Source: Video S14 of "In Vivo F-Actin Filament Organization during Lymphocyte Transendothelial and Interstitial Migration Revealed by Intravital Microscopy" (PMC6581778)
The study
The authors use confocal intravital microscopy of the inguinal lymph node in living mice to film lymphocytes leaving the blood through high endothelial venules (HEVs), and test what actin regulators and myosin II do in this.

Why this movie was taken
It compares drug-treated and control cells in the same vessels. LifeAct-GFP lymphocytes (GFP marks F-actin) were either untreated (green) or treated with blebbistatin, a myosin II inhibitor, and labelled with CellTracker Orange (magenta; these also carry GFP, so may look pink or white). Both sets were injected intravenously into one mouse. Indigo is anti-PECAM-1 antibody (Alexa Fluor 647), outlining vessels and endothelial junctions. Single panel; stated rate 1 frame per 30 s; printed clock 0 to about 60 min (delay after injection not stated). Some frames are repeats. Scale bar 70 µm.

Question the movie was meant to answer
Do treated and control lymphocytes differ in how they attach to, move along or cross the HEV walls during the hour?

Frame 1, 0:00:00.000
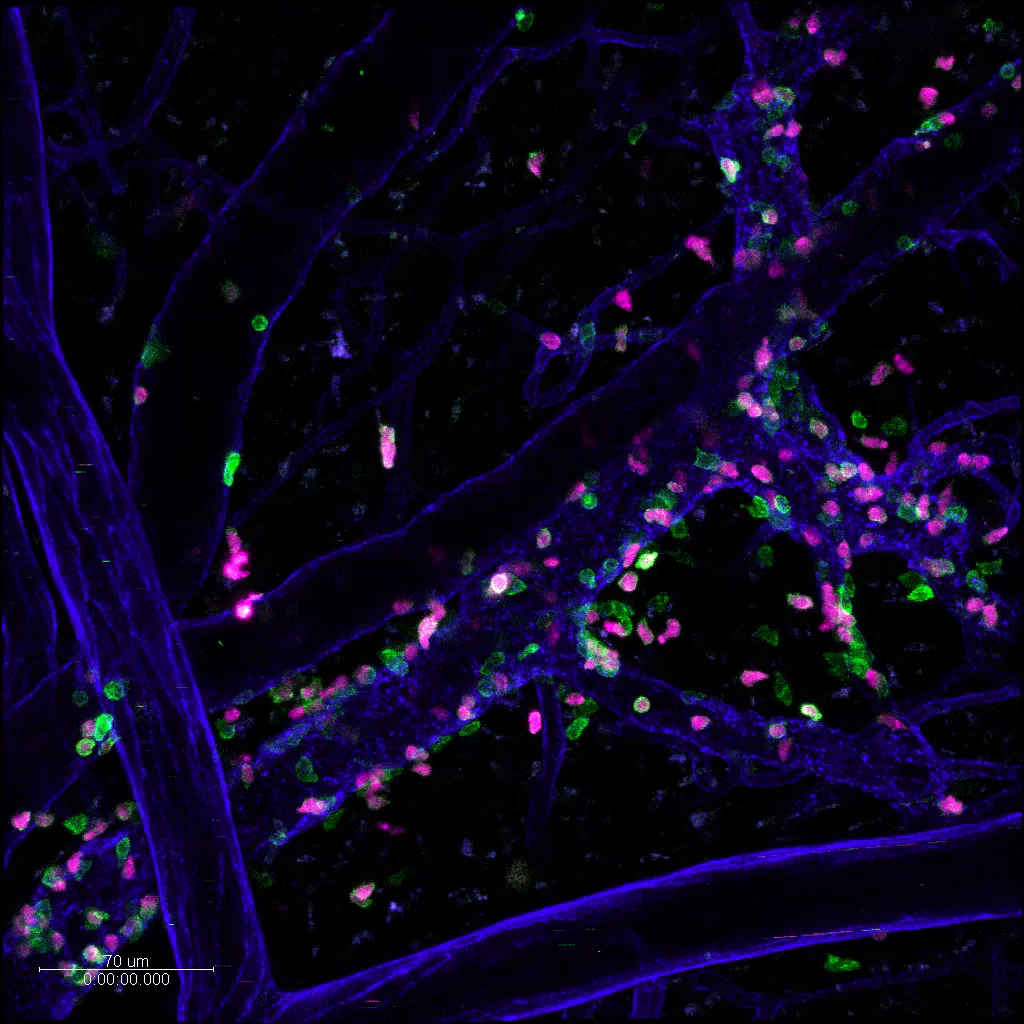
In this mouse lymph node, high endothelial venules (HEVs) are recruiting circulating lymphocytes from the blood. From other work, lymphocytes roll on HEV addressins through L-selectin, arrest when chemokines activate integrins such as LFA-1, crawl over the endothelium, squeeze through its wall and then migrate through the tissue. Actin polymerization pushes the front forward, while myosin II contracts the rear and helps bring the stiff nucleus through narrow gaps. The experiment probes that second part: control LifeAct-GFP cells share the same vessels with CellTracker Orange cells whose myosin II was probably inhibited by blebbistatin, though the drug is not confirmed.

Recruitment is already well under way at clock zero. Both populations crowd the branching venules, where anti-PECAM-1 gives a patchy, punctate wall, while the large smooth-walled vessels hold few cells, as expected if adhesion is specific to HEVs. Treated cells are abundant on these walls, so the drug has not abolished attachment. Many lymphocytes on the venules are rounded, whereas several of both kinds appear outside the PECAM-1 outline, some elongated, so some treated cells have probably already crossed. One frame cannot separate slow from fast crossing, and cells above or below a vessel can look as if they are inside it.

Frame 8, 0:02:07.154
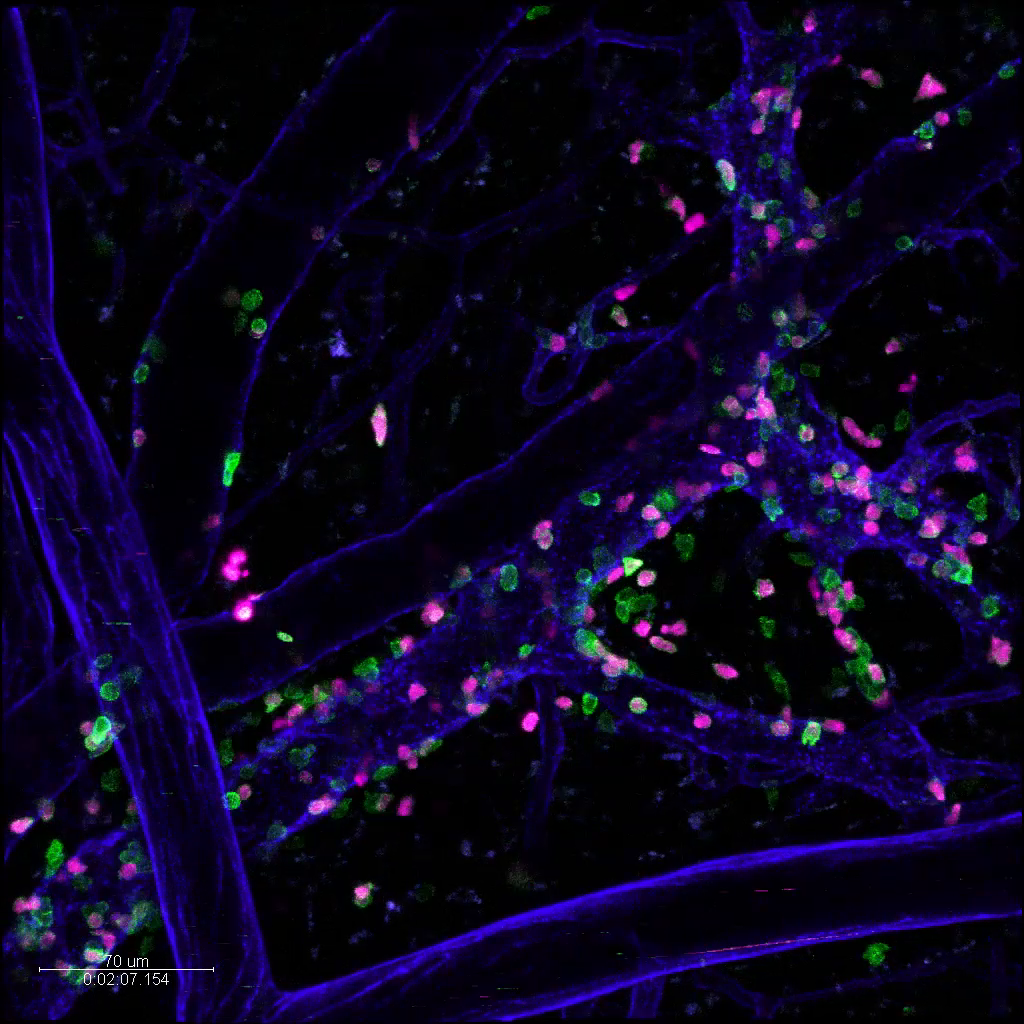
Both populations keep migrating, so the treatment has not stopped lymphocyte locomotion. In the tissue enclosed by the venule loop, two treated cells move steadily toward the main venule trunk, covering roughly 11-15 µm in two minutes (about 5-7 µm/min). Over the same interval, a control cell beyond the large smooth-walled vessel travels a similar distance, while another inside the loop barely moves. A treated cell beside the venule junction has stretched into a long, curved body.

On the lower branch of the loop, a dim treated cell, probably deep in the stack, moves about 15 µm from within the venule's outline to its loop-facing PECAM-1 edge, as a cell about to leave might. It passes behind another cell on the way, so this is the best candidate rather than a proven exit. A second treated cell glides about 23 µm along the same edge (11 µm/min).

Actin polymerization at the front probably drives these treated cells. If the drug is blebbistatin, enough force remains without full myosin II activity, at least where gaps are loose; residual activity is also possible. On the other venules, mixed clusters reshuffle but stay crowded, so crossing by the two populations remains uncompared.

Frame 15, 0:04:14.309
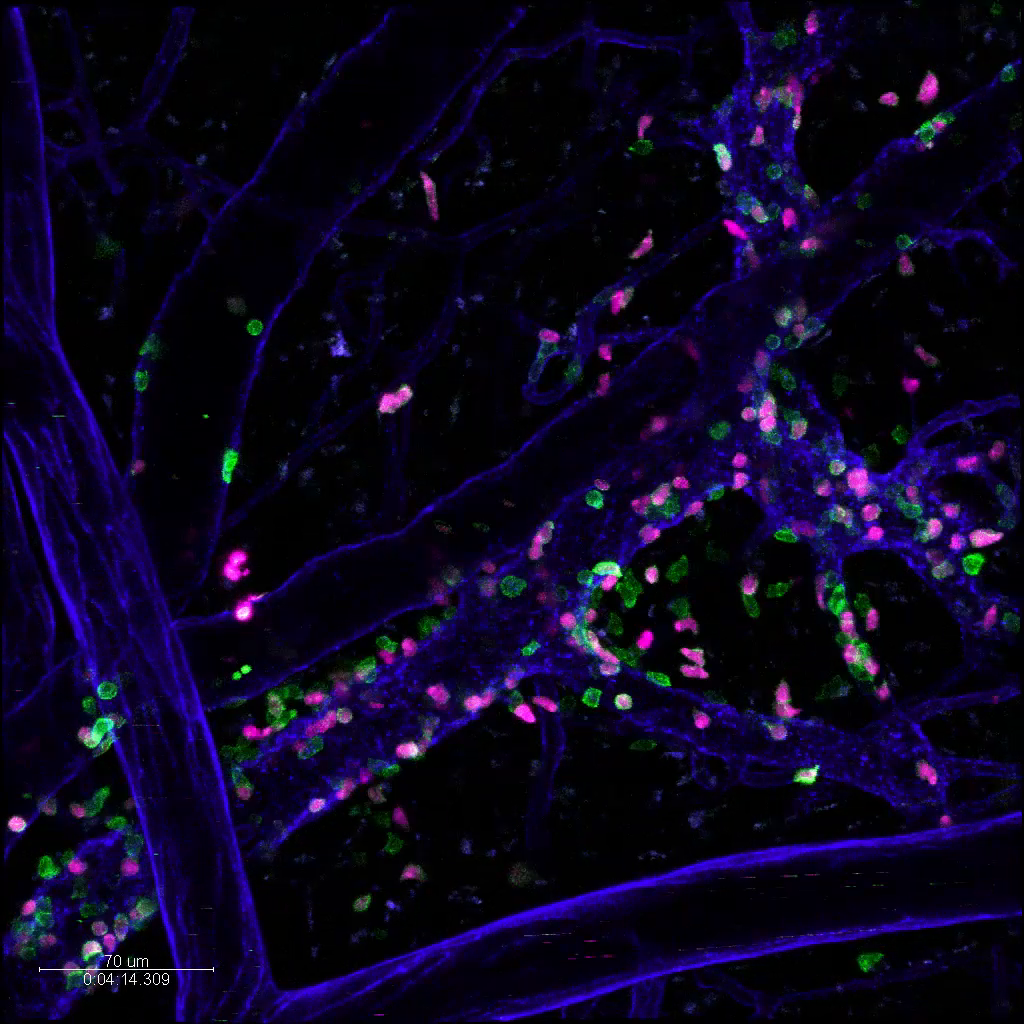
The lower branch of the loop gives the first likely treated exit. The dim treated cell that had reached the loop-facing PECAM-1 edge is beyond it by 3:19 and lies some 9 µm into the tissue by 4:14, stretched at first. The passage over the edge takes about 1.5 minutes, similar to endothelial crossing times measured in other HEVs (PMC9715433). Its rear therefore comes through despite treatment. A second treated cell, still gliding along this edge, meets it there, so the two briefly look like one stretched cell.

Other movements warn against reading every PECAM-1 edge as a crossing. A GFP-bright cell that began on the loop-facing edge crosses the lower branch's whole projected width to the opposite edge, covering about 18 µm (8 µm/min) and changing from rounded to angular. It could be crawling over the outside of the venule; its mixed signal leaves its treatment uncertain. At the upper venule, a very CellTracker-bright, GFP-poor treated cell moves from the tissue onto the venule's edge, the opposite direction to an exit.

Adhesion can also be brief: one cell appears on the trunk near the junction and is gone within a minute, while one of two neighbouring control cells in a smooth-walled vessel disappears, probably carried off by flow. Away from the HEVs, a thin treated cell about 20 µm long moves some 25 µm (12 µm/min), perhaps squeezing through a narrow path.

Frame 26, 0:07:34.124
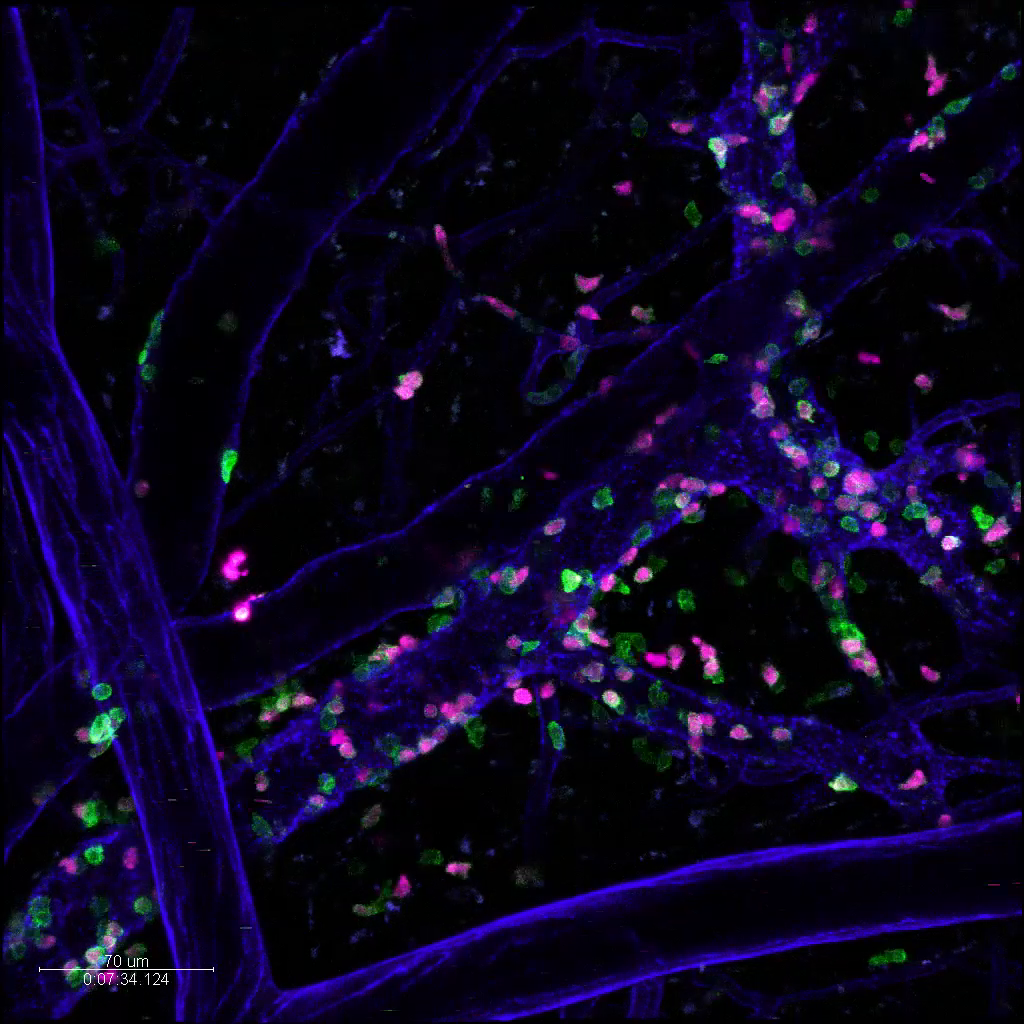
The two treated cells that met at the lower branch's loop-facing edge now separate. The one that had come from within the venule's outline moves about 7-8 µm farther into the loop tissue, becomes compact and nearly stops, which strengthens the reading of a completed exit with a freed rear. The other continues along the edge for about 20 µm and slips back over the venule's outline, so cells at this wall crawl along it in both directions.

The CellTracker-bright treated cell that came from the tissue crosses the upper venule's PECAM-1 edge and reaches the middle of its outline. In projection it could be crawling above or below the vessel, in the narrow sheath around an HEV where lymphocytes are known to travel (PMC9715433), rather than entering the blood.

On a smooth wall, a round control cell that had held its place since the start, for more than five minutes, is released. Late in the interval, a rounded cell carrying both labels, so probably treated, appears on the right-hand venule, too recently to call arrested. The GFP-bright cell on the lower branch creeps about 14 µm along its edge (4 µm/min, half its earlier speed). The thin treated cell away from the HEVs is joined by a second stretched one. Neither population shows a clear adhesion defect.

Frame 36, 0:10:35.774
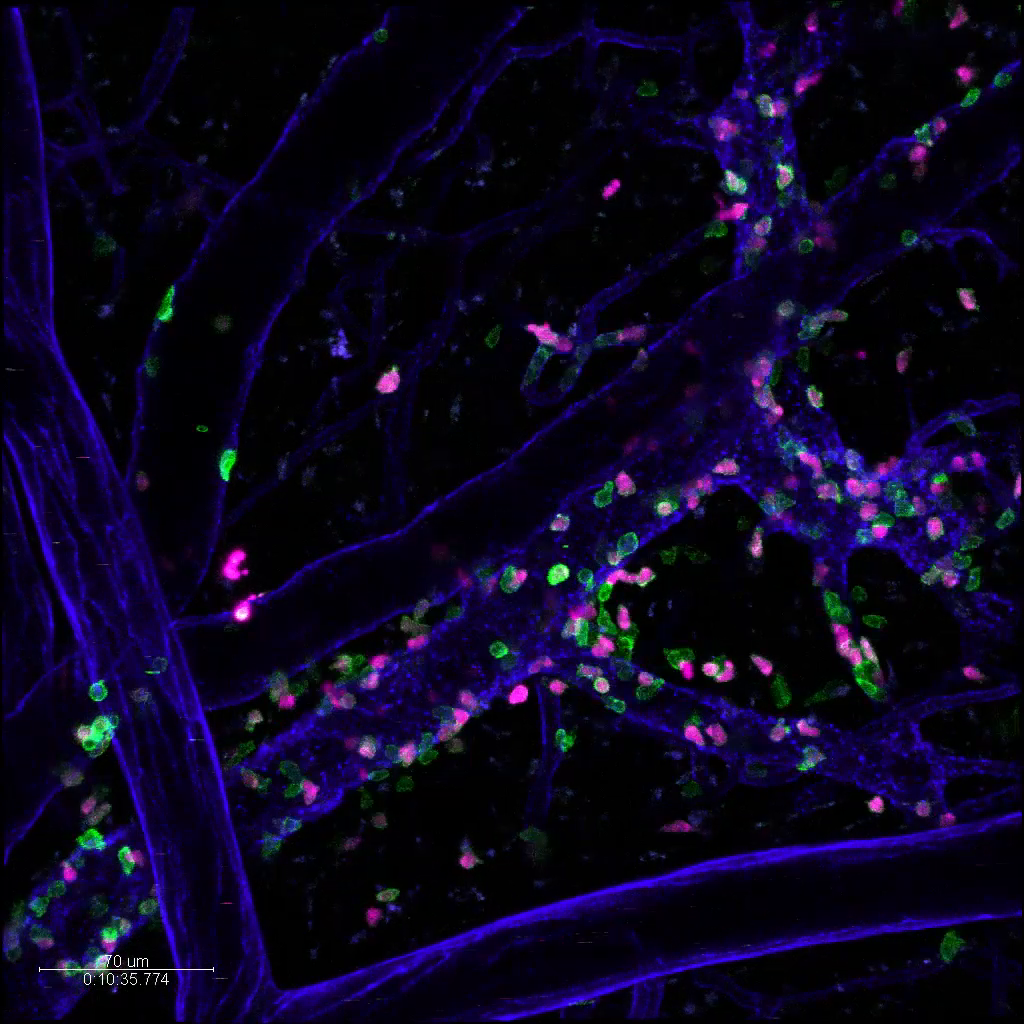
Within the vessel network, both populations are still adhering and crawling, but confinement shapes movement as much as treatment does. The thin treated cells away from the HEVs follow a narrow PECAM-1-lined path toward a small capillary loop that also holds stretched control cells. One advances about 20 µm (7 µm/min). Their thinness therefore probably reflects squeezing inside a capillary rather than slow rear retraction.

At the upper venule, two treated cells use the same edge. One moves about 17 µm outward over the PECAM-1 edge between 6:57 and 9:04 and lingers just outside, a possible exit. The CellTracker-bright cell that had come in from the tissue then turns back across the outline toward that edge. Such a return makes it likely that cells here move over the outside of the wall, so position relative to the edge is weak evidence of crossing.

Near the venule junction, control cells now line the loop-facing wall, some elongated along it, consistent with crawling or recent exit. In the adjacent tissue, one treated cell moves roughly 13 µm away from the trunk while two neighbours barely move. A row of very bright, round, double-labelled cells spans about 170 µm of the trunk at 7:52 and is gone by the next image, probably carried by blood flow rather than arrested. Crossing rates still cannot be compared.

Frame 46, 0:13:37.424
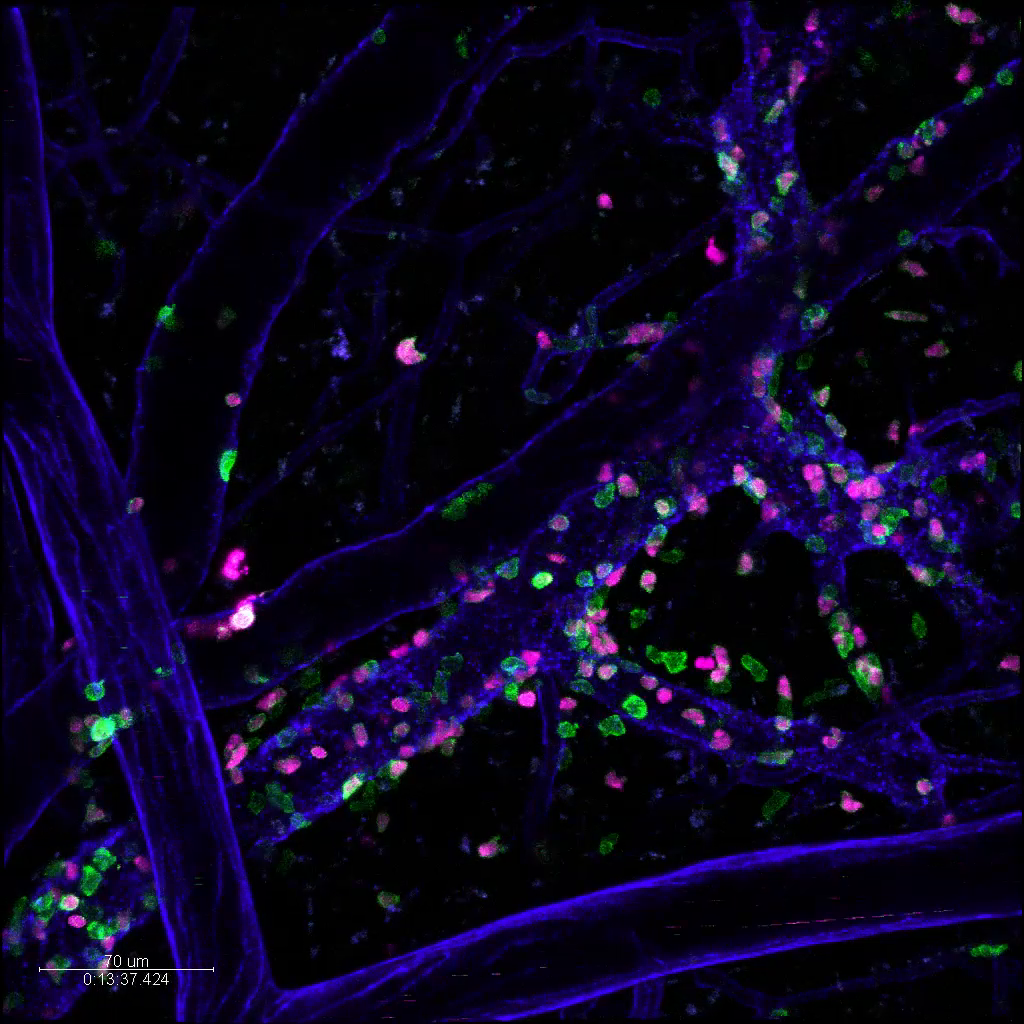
The lymphocytes keep crossing vessel outlines, but one treated cell shows how misleading that can be. The CellTracker-bright cell on the upper venule slips out over the same PECAM-1 edge it had entered by, is clearly outside by about 12:06, continues alongside the venule and becomes compact. It started in the tissue and returned to it, so this is not good evidence of exit from blood; it was more likely crawling over the outer wall, or it crossed the endothelium both ways. Its freed rear does show that treated cells can still retract.

In the capillary loop, one treated cell leaves its partner and glides about 31 µm (10 µm/min), confirming that these are separate cells.

At the venule junction, control cells lining the loop-facing wall move roughly 15-20 µm into the tissue, supporting recent exit. Meanwhile a treated cell in the loop moves about 16 µm toward the lower branch, lengthening as it arrives, so cells at a vessel edge are not always leaving.

Very bright double-labelled cells pass again through the large smooth-walled vessel beside the trunk, appearing at successively farther points. A row like this, including the earlier one, may be one flowing or rolling cell caught repeatedly during a scan.

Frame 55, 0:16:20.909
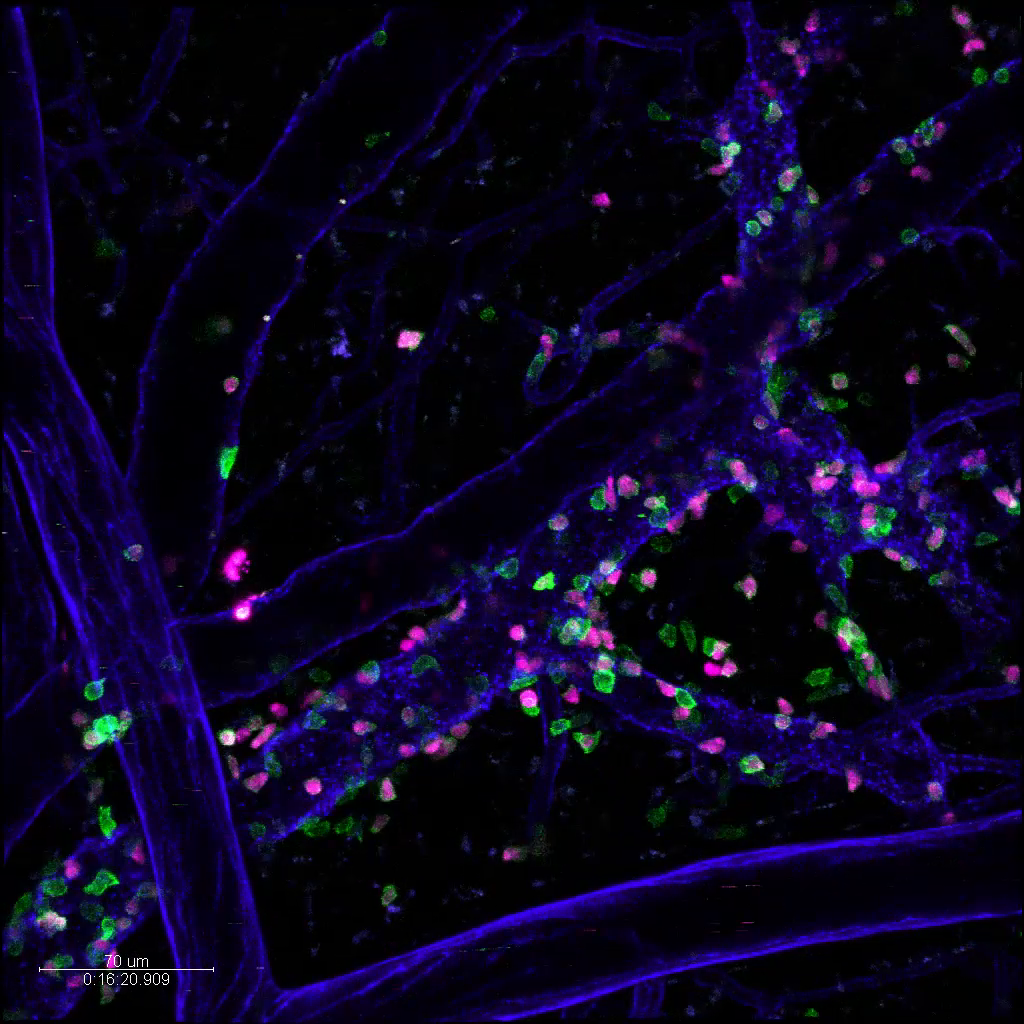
The large vessel beside the trunk is carrying control cells along its wall without holding them. A bright control cell appears next to the trunk at 14:50, lies about 20 µm farther along at 15:08, and by 15:44 is gone, replaced by beaded control tracks much farther down the same vessel, the longest about 30 µm. One cell scanned repeatedly could explain the sequence. It moved far faster than a crawler, which favours rolling or flow near the wall, with selectin or integrin bonds too brief to stop it. Another control cell stays fixed on a smooth wall throughout, so HEVs are not the only site of lasting attachment.

Beyond the trunk wall, a control cell travels about 14 µm along the lower branch toward the junction (5 µm/min). In the loop tissue, a treated cluster hardly shifts while nearby control cells move roughly 10 µm. Yet the CellTracker-bright treated cell outside the upper branch covers about 14 µm, mostly in one burst, then pauses at the vessel edge. These few cells therefore cannot establish a treatment-related motility defect.

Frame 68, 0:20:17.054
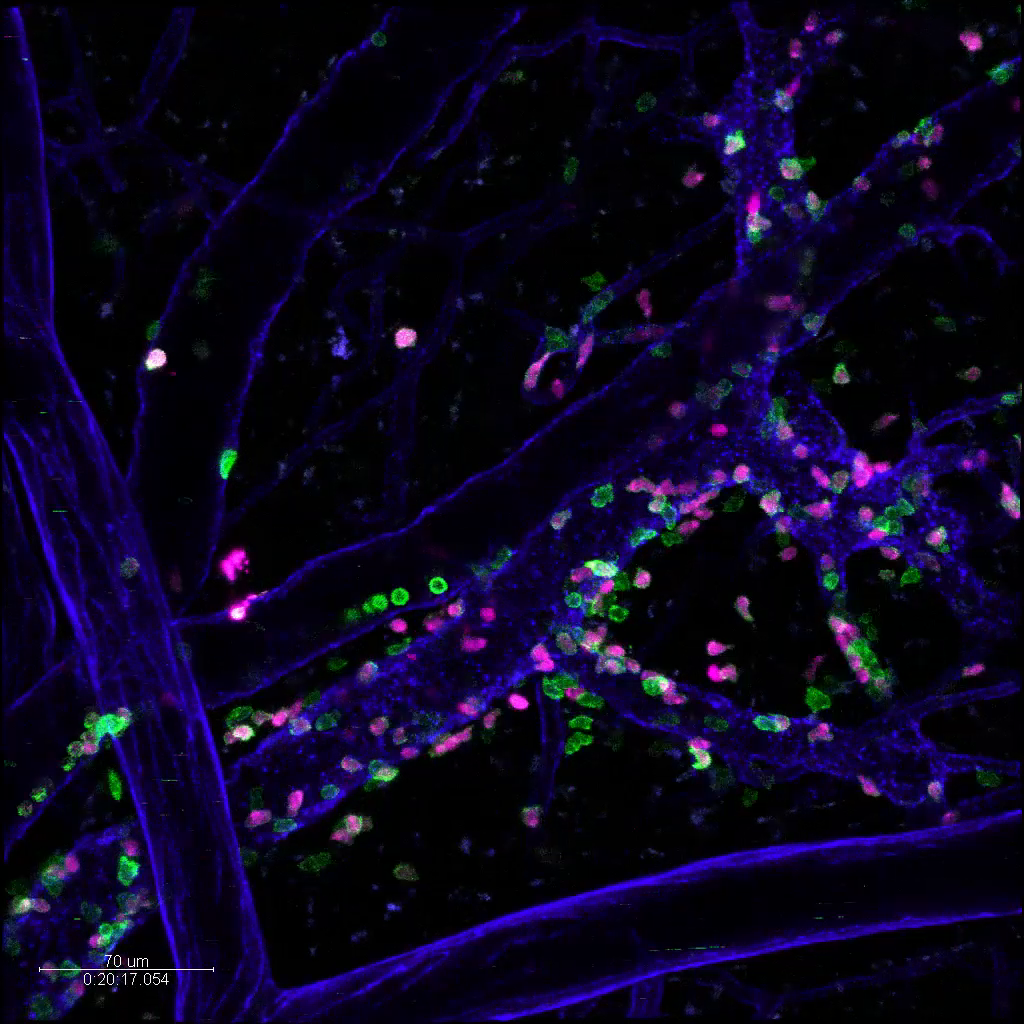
The lymphocytes are crawling in search of places to cross the HEV wall, and near this trunk the control cells are the more mobile. A GFP-bright cell that was nearly stationary on the trunk speeds up and travels about 23 µm to the crowded loop-facing wall, as expected for integrin-dependent crawling before exit, though its crossing is not seen. In the loop tissue, a control cell leaves the treated cluster and covers some 40 µm (about 10 µm/min), while the treated cells hardly move. Weak rear contraction could hold them, but so could local adhesion or poor health.

Treated cells are also gathering along the loop-facing trunk wall, which could mean delayed crossing or simply continued arrival. At the upper venule, the CellTracker-bright treated cell that had been outside moves about 32 µm and crosses the PECAM-1 edge inward a second time. Repeated passage in and out suggests crawling along the outer wall, perhaps between the endothelium and its sheath, rather than repeated transmigration.

In the capillary loop, treated cells advance and stretch as controls did, supporting confinement as the cause. In the smooth-walled vessel beside the trunk, a row of round control cells with ring-like cortical F-actin probably records one rolling or flowing cell, not several arrests.

